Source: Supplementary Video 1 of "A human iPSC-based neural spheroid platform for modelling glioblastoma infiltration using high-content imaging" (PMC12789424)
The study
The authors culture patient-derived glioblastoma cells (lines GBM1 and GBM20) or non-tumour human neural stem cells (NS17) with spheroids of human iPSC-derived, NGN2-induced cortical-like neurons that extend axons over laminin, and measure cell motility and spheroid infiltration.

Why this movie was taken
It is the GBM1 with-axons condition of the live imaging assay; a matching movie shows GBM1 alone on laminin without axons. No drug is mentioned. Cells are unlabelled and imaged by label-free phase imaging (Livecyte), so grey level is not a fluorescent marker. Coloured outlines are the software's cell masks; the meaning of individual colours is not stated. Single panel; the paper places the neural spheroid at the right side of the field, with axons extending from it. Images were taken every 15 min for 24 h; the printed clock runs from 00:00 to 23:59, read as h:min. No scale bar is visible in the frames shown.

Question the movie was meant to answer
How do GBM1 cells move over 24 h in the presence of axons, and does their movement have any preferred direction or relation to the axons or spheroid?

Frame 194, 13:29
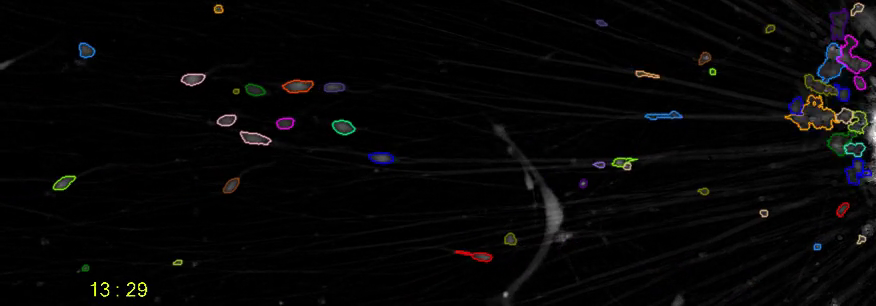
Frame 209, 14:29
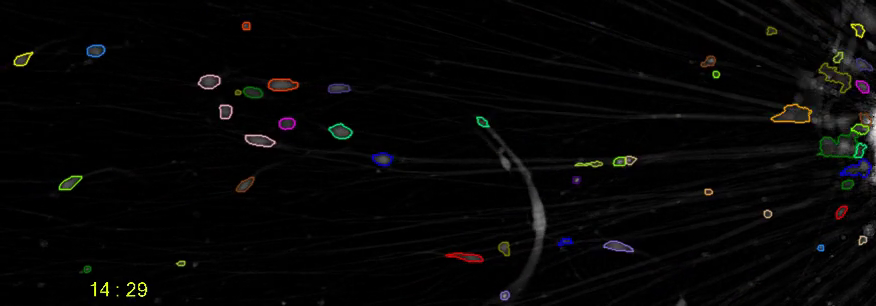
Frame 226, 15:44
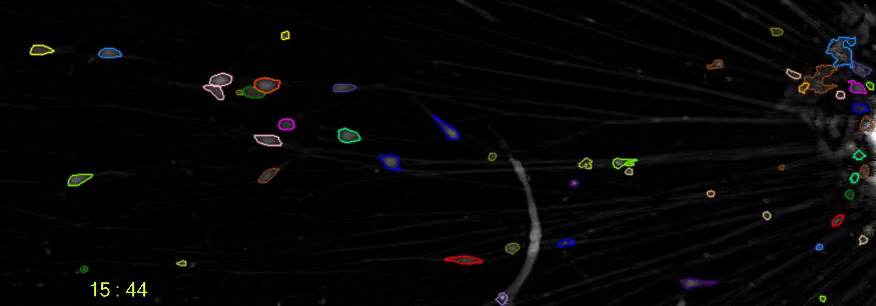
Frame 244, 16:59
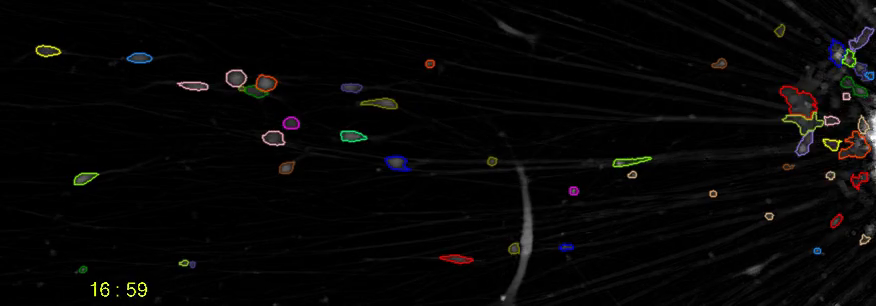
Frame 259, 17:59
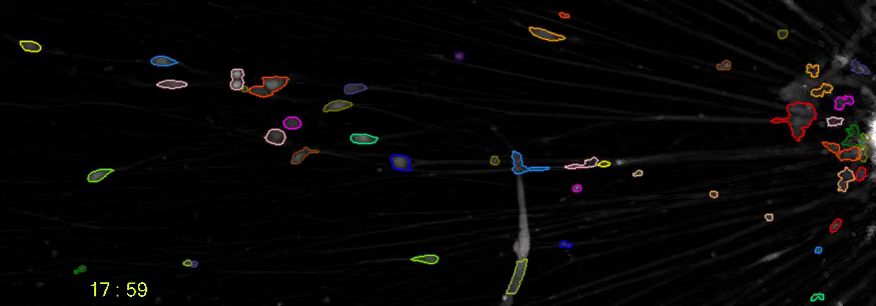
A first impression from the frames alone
Two cells make fast runs just after losing contact with the large cell. The released daughter separates at about 13:44 and then runs inward at several times the usual distal-cell pace until about 16:14, before slowing. The obliquely turned cell leaves the upper arm at about 15:00 and makes its fastest run, outward, until about 17:44, then almost stops. The directions are opposite, but the timing after release and the roughly two-hour duration are similar. Contact might hold or prime polarity, or strain the cell so that detachment starts a run. A purely elastic recoil should be much briefer. Simply meeting an aligned axon is a competing cause.

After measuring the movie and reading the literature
Two fast cell runs after leaving a neighbour
Two brain-tumour cells made unusually fast runs lasting two to three hours around the time they parted from one very large cell, but two of the four fastest cells in the movie ran with no such parting in view, so the parting cannot be shown to cause the runs.

The claim that release triggers the runs could not be properly tested: the movie offers one large neighbour and four departures from it, and the other movies offer no match.

The runs themselves are real. Cells here mostly creep: outside the three focal cells, the median two-hour net shift is 16 px (20 um) in 21 tracks. With repeated frames removed and negligible drift, the daughter reached 136 px (176 um), the largest in the movie, and the oblique cell 113 px. Four of 24 tracks exceed 70 px; two of those four had just left the large cell.

Their histories differ. The daughter, born about 08:00, sat against the large cell's lower arm for hours, moving mostly 1-3 px per image, while the large cell swept leftward over it. It emerged on the right at 13:45, ran at 13-23 px per image until about 16:15, then slowed without stopping. Onset and release coincide. The oblique cell was moving at 12 px per image from about 14:15, before a clear gap at 15:15. Its peak, 19 px, came between 16:30 and 17:30 as its heading became nearly horizontal, perhaps on joining an axon; that is inferred. The claimed common timing fails.

Is release needed? No. The sister stayed nearly still for about three hours, then from 17:30, clear of the large cell, ran 113 px in two hours. In GBM1 without axons, two of 22 tracks burst with no visible prior contact. Is release always enough? No: a spindle beside the large cell at the start shifted only 11 px in the two hours measured as the large cell moved off, though contact there is inferred.

Evidence against my reading: the other three of four departures rank high, the daughter at the 99.9th percentile, the oblique cell at the 98th-99th, the sister at the 95th. They were chosen after seeing the movie and share one neighbour, so this is a lead, not a test. One cell in the no-axon movie also pulls rapidly from a cluster.

Elastic recoil does not explain the full runs, since speed holds for ten steps in one cell and peaks late in the other. Published contact-inhibition separations last minutes or less. Pause-and-burst movement is already known in human glioblastoma slices. The source paper pools speeds and angles and does not describe the event.

I conclude, at about 60%, that these are ordinary bursts; for the daughter the large cell plausibly set the start by covering it. Mechanism is untested: no labels, 15 min sampling.

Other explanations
1. Physical hindrance then freedom (about 20% as main cause, daughter). For: it barely moves while the large cell sweeps left over it, then leaves at once. Against: does not explain the oblique cell.

2. Contact-primed polarity or contact inhibition of locomotion (about 15%). For: cells leave in opposite directions; 3 of 4 departures rank at or above the 95th percentile. Against: oblique cell accelerates before the gap and peaks late; early spindle does not burst; published separation responses last minutes or less, although they say little about later speed.

3. Elastic recoil (about 1%). Recoil should be fastest first and decay; the daughter holds 13-23 px for ten steps and the oblique cell peaks 6-10 images late. A brief recoil under 15 min cannot be excluded.

4. Tracking, drift or splicing artefact (about 2%). Drift is too small, outlines fit visible bodies, repeated frames were removed.

5. Post-mitotic run (about 2%). The daughter's mitosis was about 07:30-08:15, nearly 6 h before its run; the sister's main run was over 9 h after.

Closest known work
Nearest, PMC6301947 (opened, passages): human glioblastoma slice cultures; cells pause, then make bursts of rapid movement, with many slow and few fast cells; division does not explain it. Same: intermittent bursts and heterogeneity. Left as new: only the coincidence of two bursts with leaving one large cell, uncontrolled.

PMC4398973 (opened, passages): hemocyte contact inhibition of locomotion; tension build-up and release orchestrates repulsion. Differs in cell type and in a seconds-to-minutes time scale.

PMC5988567 (opened, passages): neural crest; tension across the contact drives separation. Differs in cell type, time scale, and does not concern a two-hour run.

PMC10937189 (abstract only): N-cadherin contacts stimulate paediatric glioma migration on neurons or astrocytes.

PMC6589087 (abstract only): heterotypic contact inhibition with active repulsion of fibrosarcoma cells.

No paper found on multi-hour glioma runs timed by release from a large cell, in a limited search.

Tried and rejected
Elastic recoil rejected for the full runs. Drift and repeated frames rejected. Percentile ranking of all four departures was run and came out partly against my reading, 3 of 4 high. The own-cell ranks there are uninformative because each run fills much of its track. Automatic valley measurement was unreliable while the oblique cell lay alongside the arm, so only the gap at t61 is used. Auto-track 34 before t55 follows the large cell and was cut. Not counted: debris tracks 40 and 49, large-cell tracks 9 and 17, short track 56 (76 px per 2 h, 14 images, enters from the top), an NS17 9-point 186 px jump, and NS17 track 14 (86 px), where enlarged frames show several small masks rather than one clear running cell. Every-separation survey not attempted: masks drop out and contact is ambiguous.

